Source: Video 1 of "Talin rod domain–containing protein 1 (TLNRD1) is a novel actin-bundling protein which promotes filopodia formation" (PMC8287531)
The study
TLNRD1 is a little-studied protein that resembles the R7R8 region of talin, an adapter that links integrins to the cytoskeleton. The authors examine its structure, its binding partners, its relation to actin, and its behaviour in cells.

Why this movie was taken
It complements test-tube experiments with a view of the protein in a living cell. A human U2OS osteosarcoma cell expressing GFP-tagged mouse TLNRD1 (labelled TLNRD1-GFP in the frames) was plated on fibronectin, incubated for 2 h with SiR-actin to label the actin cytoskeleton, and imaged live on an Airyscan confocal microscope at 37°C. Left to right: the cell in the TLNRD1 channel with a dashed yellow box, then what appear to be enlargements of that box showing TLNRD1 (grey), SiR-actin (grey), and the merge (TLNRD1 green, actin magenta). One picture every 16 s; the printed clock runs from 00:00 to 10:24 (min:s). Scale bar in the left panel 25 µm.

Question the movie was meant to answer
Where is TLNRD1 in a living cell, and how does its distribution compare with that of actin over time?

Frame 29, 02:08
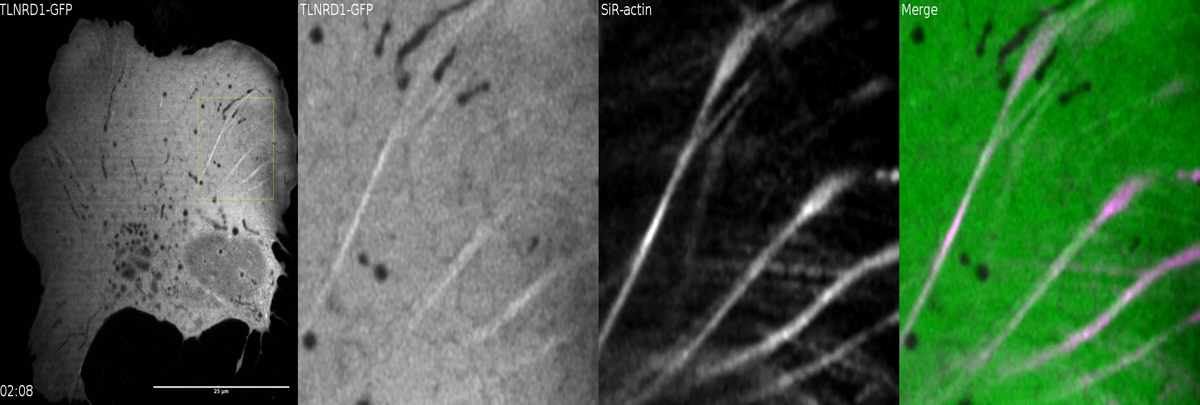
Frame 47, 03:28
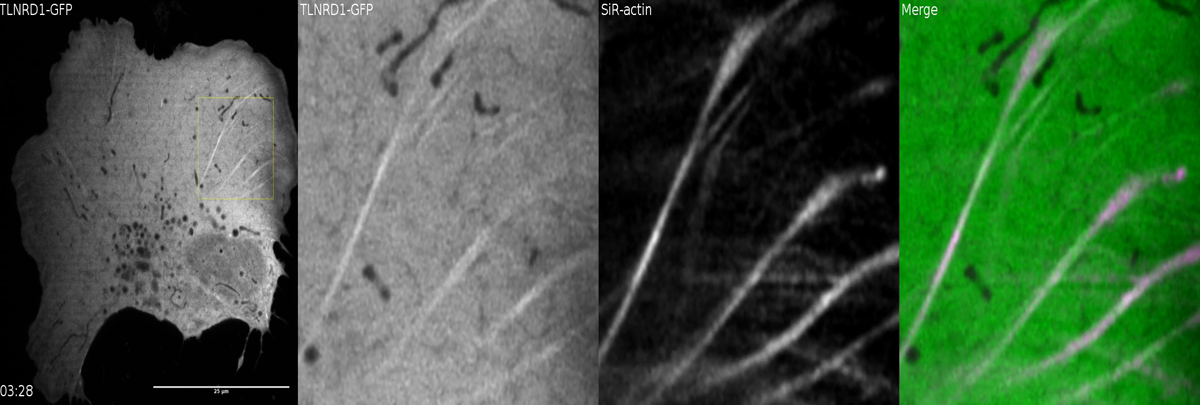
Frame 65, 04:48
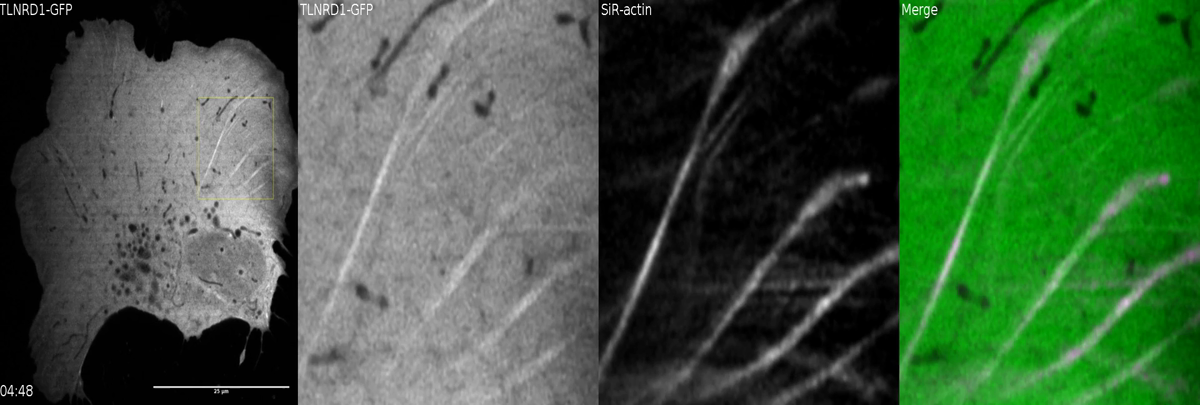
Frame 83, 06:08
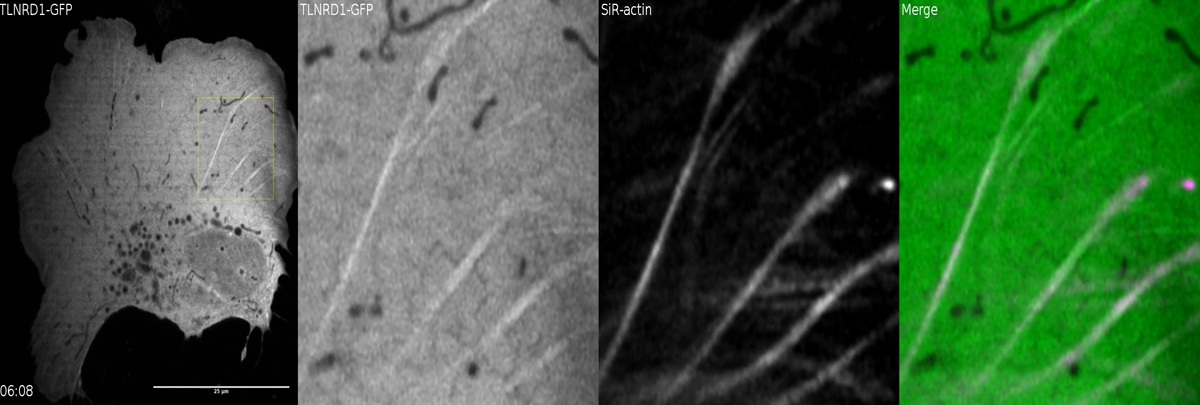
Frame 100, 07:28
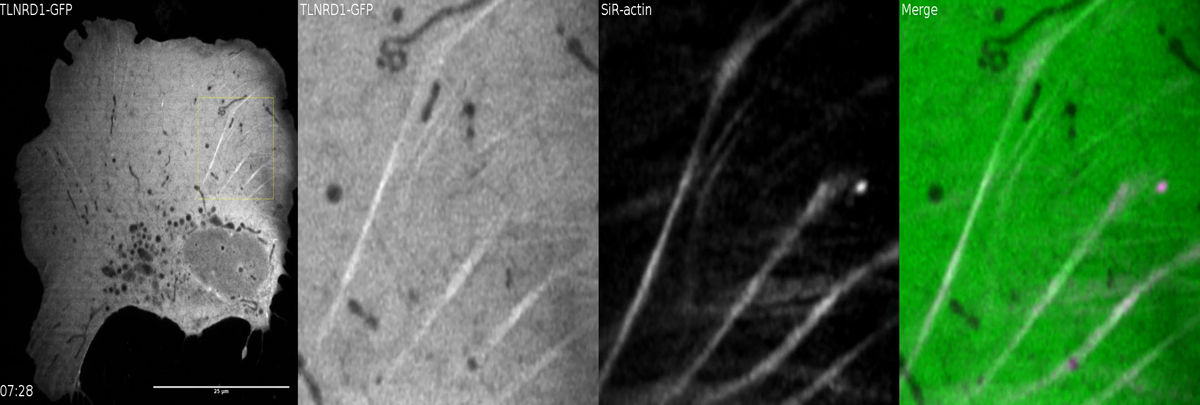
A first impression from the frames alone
Two compact actin bodies enter by the same route, one after the other, and reach the same fibre end. Seen: a beaded actin body enters by about 01:36, moves inward and merges with the flare by about 06:08. A second, first with a short tail, enters by about 05:20 on nearly the same path and overlaps the outer flare by 10:08. Faint actin persists at the flare. Inference: the fibre end may be a preferred receiving site for actin recycled from collapsed filopodia, ruffles or retraction fibres. A link pulling the bodies along the fibre axis, a stalled actin-coated vesicle or a small membrane-bound actin structure are alternatives. The route repeats, which is not explained by the background.

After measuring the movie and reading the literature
Two actin clumps reach one stress fibre's end
In one living bone-cancer cell, two bright clumps of actin came in from the cell edge, minutes apart, along nearly the same path to the end of one stress fibre, most likely carried by the normal inward flow of actin.

What cannot be settled comes first. Whether actin from the bodies enters the fibre, where the bodies come from and whether this fibre end is a preferred site all need photoactivation, whole-margin actin imaging and many cells. This movie has two events at one fibre end in one cell, and the paper has no other movie.

The observation itself holds: 2 of 2 isolated actin bodies seen in the crop travel from the margin to the outer end of the same radial stress fibre. The first, a double bead, has a fragment at the crop edge by 00:32–00:48, earlier than reported; the second, about half a micrometre wide, enters near 05:04–05:20. Their paths differ by 0.2–0.65 µm.

The simplest reading is ordinary. Measured outside the flare, at the same times and with the bodies left out, actin beside the lane moves inward at 0.39–0.63 µm/min while body 1 passes, and 0.63–0.72 while body 2 enters; the lane itself gives 0.53–0.55 and 0.89. Flow therefore accounts for most of the motion. In the shaft it falls to 0.27–0.41, and body 2 slows to 0.40 beside the flare. Slowing of actin flow at adhesions is known (PMC2535565); no adhesion marker was imaged here.

Some measurements go against pure passive carriage. Body 2 exceeds its surroundings by about 25–40%. Body 1 speeds up from 0.51 to 0.72 while joining, and a faint actin bridge precedes it. An extra pull is possible, but the hint that docking made the flare slide was not robust.

Uptake is also only inferred. A streak continues from body 1 into the shaft, parallel to older beads. Yet its contrast drops at 06:56, the shaft shows no lasting rise in actin, and body 2 is still separate when the movie ends.

The chance of a second body entering so near the first is 0.04–0.07, but that is an after-the-fact figure from one pair, and a shared flow lane would explain it. A vesicle is less likely, since the GFP shows no hole where organelles do. A SiR-actin clump is not excluded.

The parts of the source paper examined, including Fig. 4 G, use the movie only for TLNRD1 on stress fibres. Related papers show filopodia moving inward into arcs or the lamellum (PMC2910478; PMC4167701). This is a clear example of a known kind of behaviour.

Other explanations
1. Extra pulling along an actin link (about 25%; may act with flow). For: faint bridge ahead of body 1 (55–87 grey levels against 0–12, 03:12–04:48) and tail ahead of body 2 (14–62 against 0–14); body 2 faster than its surroundings. Against: most of the speed is explained by flow; a bridge can be blur or passive actin; the hint that the flare slid faster after docking (0.09–0.23 to 0.56–0.70 µm/min) was not robust.
2. Actin-coated vesicle (about 8%). For: round, compact. Against: no dark GFP hole; tail lies ahead, opposite to a comet tail. A vesicle below resolution is not excluded.
3. SiR-actin clump or drug effect (about 10%). SiR-actin derives from jasplakinolide (established knowledge); no control with another label.
4. Filopodium or fold above or below the cell (about 15%). Single plane; cannot be separated.
5. Preferred receiving site (about 10%). Untested. A second body entering within 8–14 px of the first by chance on a 405 px margin has probability 0.04–0.07, but this is after the fact, n = 2, and a shared flow lane gives the same route.
6. Stage drift or splice (below 1%). Bottom outline moved 0 px and nucleus 2.4 px of the left panel, about 10 px enlarged, upward, while bodies moved over 50 px left. Whole-crop registration gave a 22–26 px downward shift with little sideways shift, in the direction of the fibre and organelle movement, not of the bodies; left-panel registration may be biased to zero by fixed scan lines.

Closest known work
Nearest: PMC2535565 (opened, passages): fast lamellipodial flow (0.5–7 µm/min) turns into slow lamellum flow (0.05–2.5) at adhesions; flow along radial fibres and between them is equal. Same: speed range, slowing. Differs: no discrete bright bodies in the passages read.
PMC2910478 (opened, passages): filopodia move toward the cell body; some become actin arcs, others vanish in the transition zone. Differs: B16F1 cells, arcs.
PMC4167701 (opened, passages): filopodia shaft adhesions and radial bundles join the lamellum. Differs: adhesions followed, not actin bodies.
PMC8960877 (opened, passages): filopodial actin twists, buckles and flows rearward; a possible source.
Nemethova et al. 2008 (filopodia feed contractile bundles) is recalled; the search did not return it, so it is a lead only and may already cover this.
Left as new: two compact bodies in succession at one radial fibre end, in 1 cell.

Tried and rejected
Drift as the cause. Vesicle test by GFP exclusion: none seen, control works. Lasting gain of actin in the fibre: not shown. Flare release by docking: suggestive in a check, not robust in a check. Bodies faster than all surroundings (a check reading): narrowed after a time-matched test outside the flare. GFP texture as a flow measure: failed its control. Further bodies on other fibres: none isolated.

